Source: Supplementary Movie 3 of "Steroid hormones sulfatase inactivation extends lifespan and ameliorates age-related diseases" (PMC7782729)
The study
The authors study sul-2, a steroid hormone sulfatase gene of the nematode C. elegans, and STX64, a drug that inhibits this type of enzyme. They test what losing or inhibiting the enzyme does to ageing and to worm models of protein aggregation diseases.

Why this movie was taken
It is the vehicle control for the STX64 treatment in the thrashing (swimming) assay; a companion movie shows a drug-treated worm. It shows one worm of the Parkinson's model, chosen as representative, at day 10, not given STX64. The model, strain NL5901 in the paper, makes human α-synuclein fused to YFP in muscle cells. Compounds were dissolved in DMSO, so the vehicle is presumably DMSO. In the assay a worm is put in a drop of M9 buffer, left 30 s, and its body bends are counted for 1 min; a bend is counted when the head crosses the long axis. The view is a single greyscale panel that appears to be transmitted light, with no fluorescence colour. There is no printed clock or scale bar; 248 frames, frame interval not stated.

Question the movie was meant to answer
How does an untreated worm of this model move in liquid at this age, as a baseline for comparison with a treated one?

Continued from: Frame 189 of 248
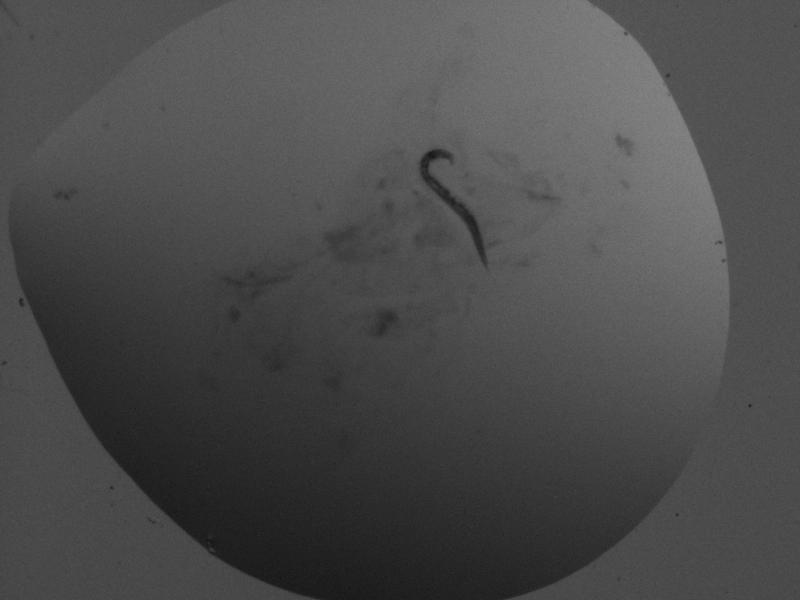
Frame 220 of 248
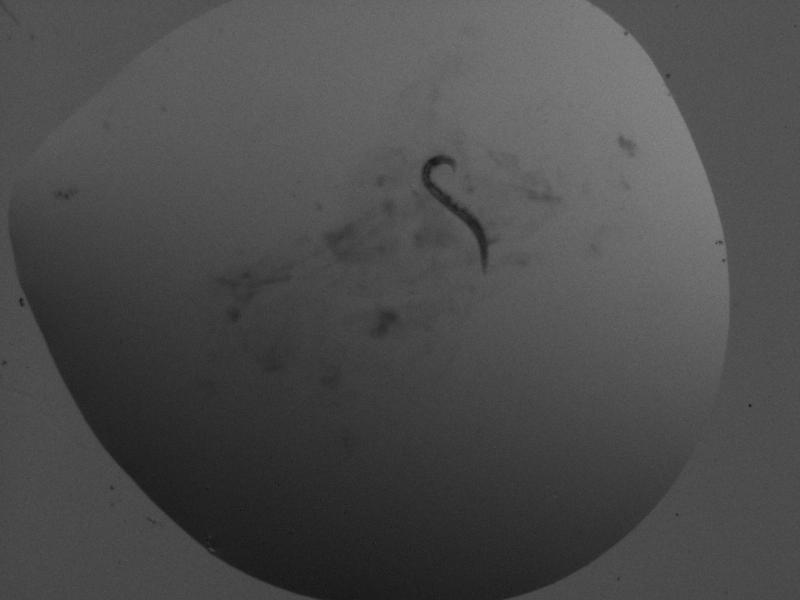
The worm finishes the rear stroke, then almost stops, holding an S for the rest of the interval. The new rear bend deepens until about frames 199 to 205 and then stays in place through frame 220. The head hook persists too, though its tip twice loosens slightly, around frames 200 to 204 and 216 to 219, and curls in again each time.

This stillness is not limp. The elastic cuticle should pull a relaxed worm straight quickly in thin buffer, so muscles on opposite sides of the head and rear probably remain active. Sustained motor drive without the signal to swap sides would do this, and the small flexions suggest that head drive fluctuates without switching. Slow muscle relaxation or stiffening could contribute, but the quick releases seen earlier make those less likely as the main cause.

Neither bend moves toward the tail, which weakens the forward-wave reading I favoured at frame 189: if there was a wave, it has stalled. A pause in swimming is also possible, as worms in other work alternate activity with inactivity (PMC2834598). The assay would score no bend here.

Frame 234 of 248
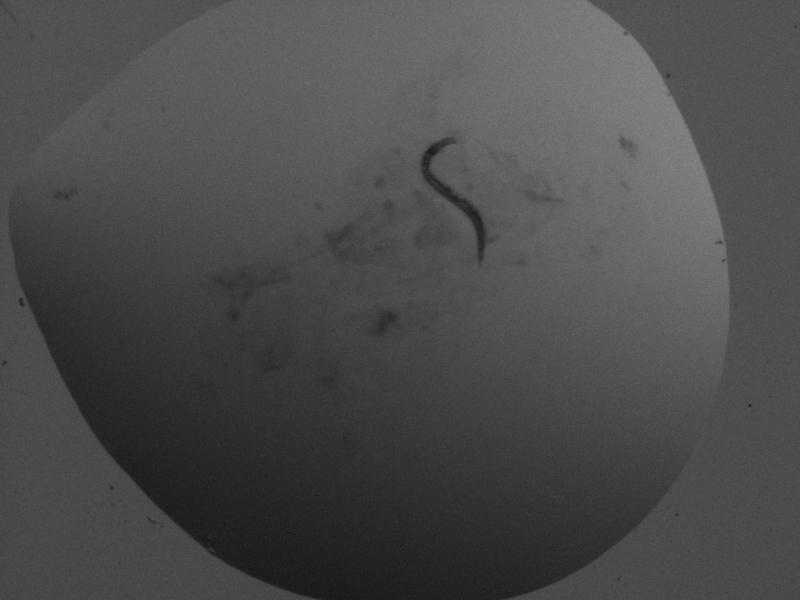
The head muscles break the pause with one quick release and re-flexion, while the neck and rear keep holding the S. The hook persists to about frame 225, starts to loosen by frame 227, opens by frame 229 and is nearly straight ahead of the neck by frame 232. By frame 234 the tip is already curling back to its usual side. Cuticle recoil could explain the opening once drive stops, but the renewed curl requires active shortening.

This repeats the head-only cycling seen around frames 100 to 119, so the stillness at frame 220 was not lasting inactivity of the whole worm. Head motor neurons can apparently restart without recruiting the body. Since neither held bend moves tailward, poor coupling from head to neck, or sustained drive to one side of the neck, remains the likelier limit; weak coupling through muscle stiffness is possible too.

The head does not cross the body axis, so the assay would count no bend despite this brisk movement.

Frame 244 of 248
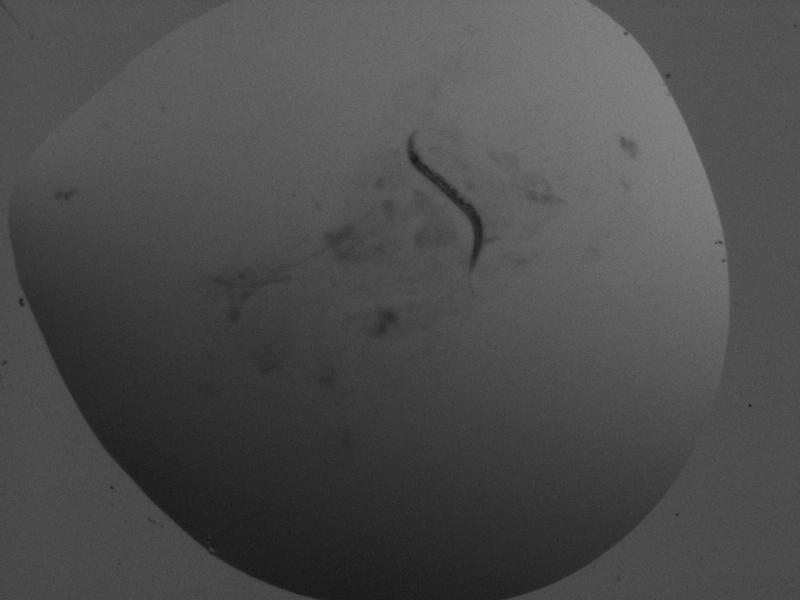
The head and neck muscles release together, while the rear keeps its opposite bend. The head flexes fully to frame 237, springs open by frame 239 and pauses. The neck then straightens further from its trunk side by frame 244, leaving only a small bend near the head, whose tip appears to be flexing back to its usual side.

This repeats the pattern seen around frames 127 to 135. It qualifies my frame 234 emphasis on sustained neck drive: that drive can last many frames, but it ends abruptly along with the head's. Loss of excitation plus cuticle recoil could explain the opening, since the front never bends past straight.

The remaining anterior bend lies nearer the head, so it did not travel tailward as in forward swimming. The rear bend deepens slightly, perhaps from weak coupling to the front or from its own drive. The head still stays on one side of the trunk's axis, so the assay would score no bend.

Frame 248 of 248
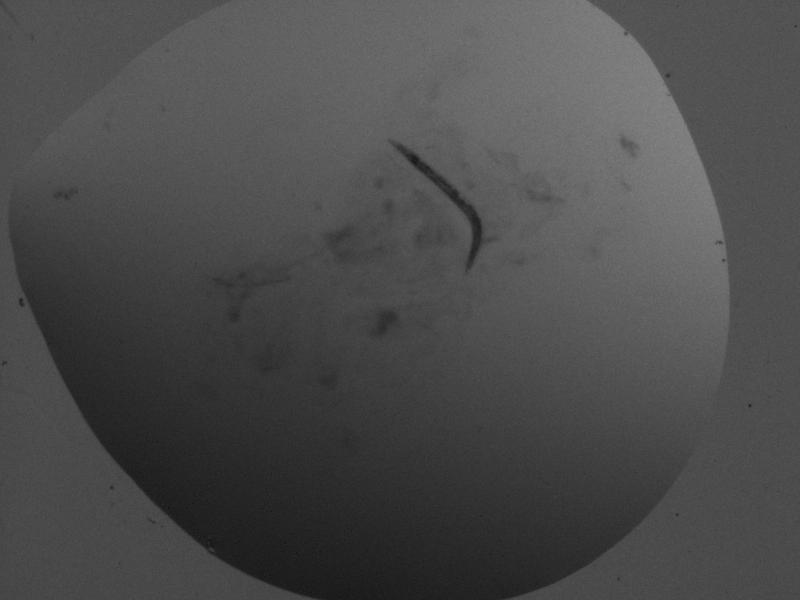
The head muscles on the usual side finish letting go, and the front half of the worm becomes almost straight while the rear keeps its opposite bend. The remaining head curve shrinks steadily through frame 246 and is gone by frames 247 to 248, so the flexion back that I thought was starting at frame 244 did not follow. The last curve disappears at the head end, which again fits local release, or a reversal-type wave, better than forward swimming. The tip stops near the line of the front trunk but beyond the line of the bent rear, so cuticle recoil after motor drive ends would be enough, and the assay would probably score one bend, depending on how the axis is drawn.

As a baseline, this untreated worm flexes its head repeatedly and switches sides at its rear, but rarely joins these into a full swimming stroke. Muscle can still shorten and relax quickly, so I favour faulty drive or coordination. In other work, ageing wild-type worms swim more slowly but keep their coordination until very old (PMC2877737), so simple slowing does not describe this worm well; α-synuclein, age and low swimming drive still cannot be separated here.

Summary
A worm swims when motor neurons contract body-wall muscle on one side while relaxing the other, and the alternating bends travel along the body. This day-10 α-synuclein worm made bends but seldom joined them into that stroke. Times are frame numbers, because the interval is unknown.

The presumed head flexed strongly to one side by frame 51 and stayed hooked, loosening in part at times, until about frame 97. Meanwhile the rear changed sides more than once (frames 57, 72 and 96–100). The head then cycled quickly between hook and release (100–135) with little response from the trunk, and lay mostly on or slightly past the trunk's line from about 137 to 160. A strong rear bend formed by frame 159 and spread toward the head; a new head hook followed by 169–178, and the rear switched again by 189. The worm then held an S almost still, apart from small flexions of the head tip, until about 225, when the head resumed cycling. It ended with its front straight and its rear still bent. Muscles could shorten far and release quickly, so faulty motor drive or coordination seems likelier than general muscle failure, though this is inference from posture.

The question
The movie answers partly. This untreated worm moves in liquid with irregular, mostly local bends, long holds and almost no headway (its centre shifts less than a fifth of a body length). Held hooks (51–96, 205–220) and head cycling without trunk movement (100–119, 225–234) show this best. By the assay's rule few movements would count: the head crosses the trunk's line about seven times, and between three and nine depending on how the axis is drawn. The crossings fall near frames 19, 27–29, 137, 161 and 246, with a marginal pair at 39–42, and none between 162 and about 245.

The companion movie of a drug-treated worm has the same number of frames. There the head crosses about 23 to 31 times, bending deeply to both sides. This agrees with better swimming after STX64 if both were filmed at the same rate, but it is one worm against one, and no bend rate can be given without the frame interval. Without worms lacking α-synuclein, the movie cannot say whether α-synuclein, age or low swimming drive is responsible. In other work, ageing wild-type worms slow down but keep their swimming coordination until very old (PMC2877737), so the poor coordination here may not be ordinary ageing alone.

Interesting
First, every deep head hook is to the same side, and swings past the trunk's line the other way are shallow. This could mean a dorsal–ventral imbalance in excitation, GABA inhibition or muscle. I am confident of the bias in this worm, but not of its cause. Marking the vulva side in many worms, then imaging calcium in dorsal and ventral muscles, would test it.

Second, the rear changes sides during a single head hook (51–96). Three times an opposite curve sweeps tailward through the rear half (51–65, 84–100, 178–193). Twice it continues a shallow neck curve that loses about half its strength or more at midbody and then regrows; once it starts just behind the midbody. Coupling across the midbody therefore looks weak but present, with rear circuits adding their own bends, as midbody motor neurons can in other work (PMC5780042). I am moderately sure of the weak coupling, less so of the local origin. Calcium imaging of motor neurons along the body would separate these.

Third, long holds end in rapid releases (96–100, 237–248), suggesting prolonged drive that switches off abruptly. This is tentative, since cuticle recoil could power the opening. Optogenetically silencing motor neurons during a hold should release it at once; a hook that persisted would point to muscle or stiffness.

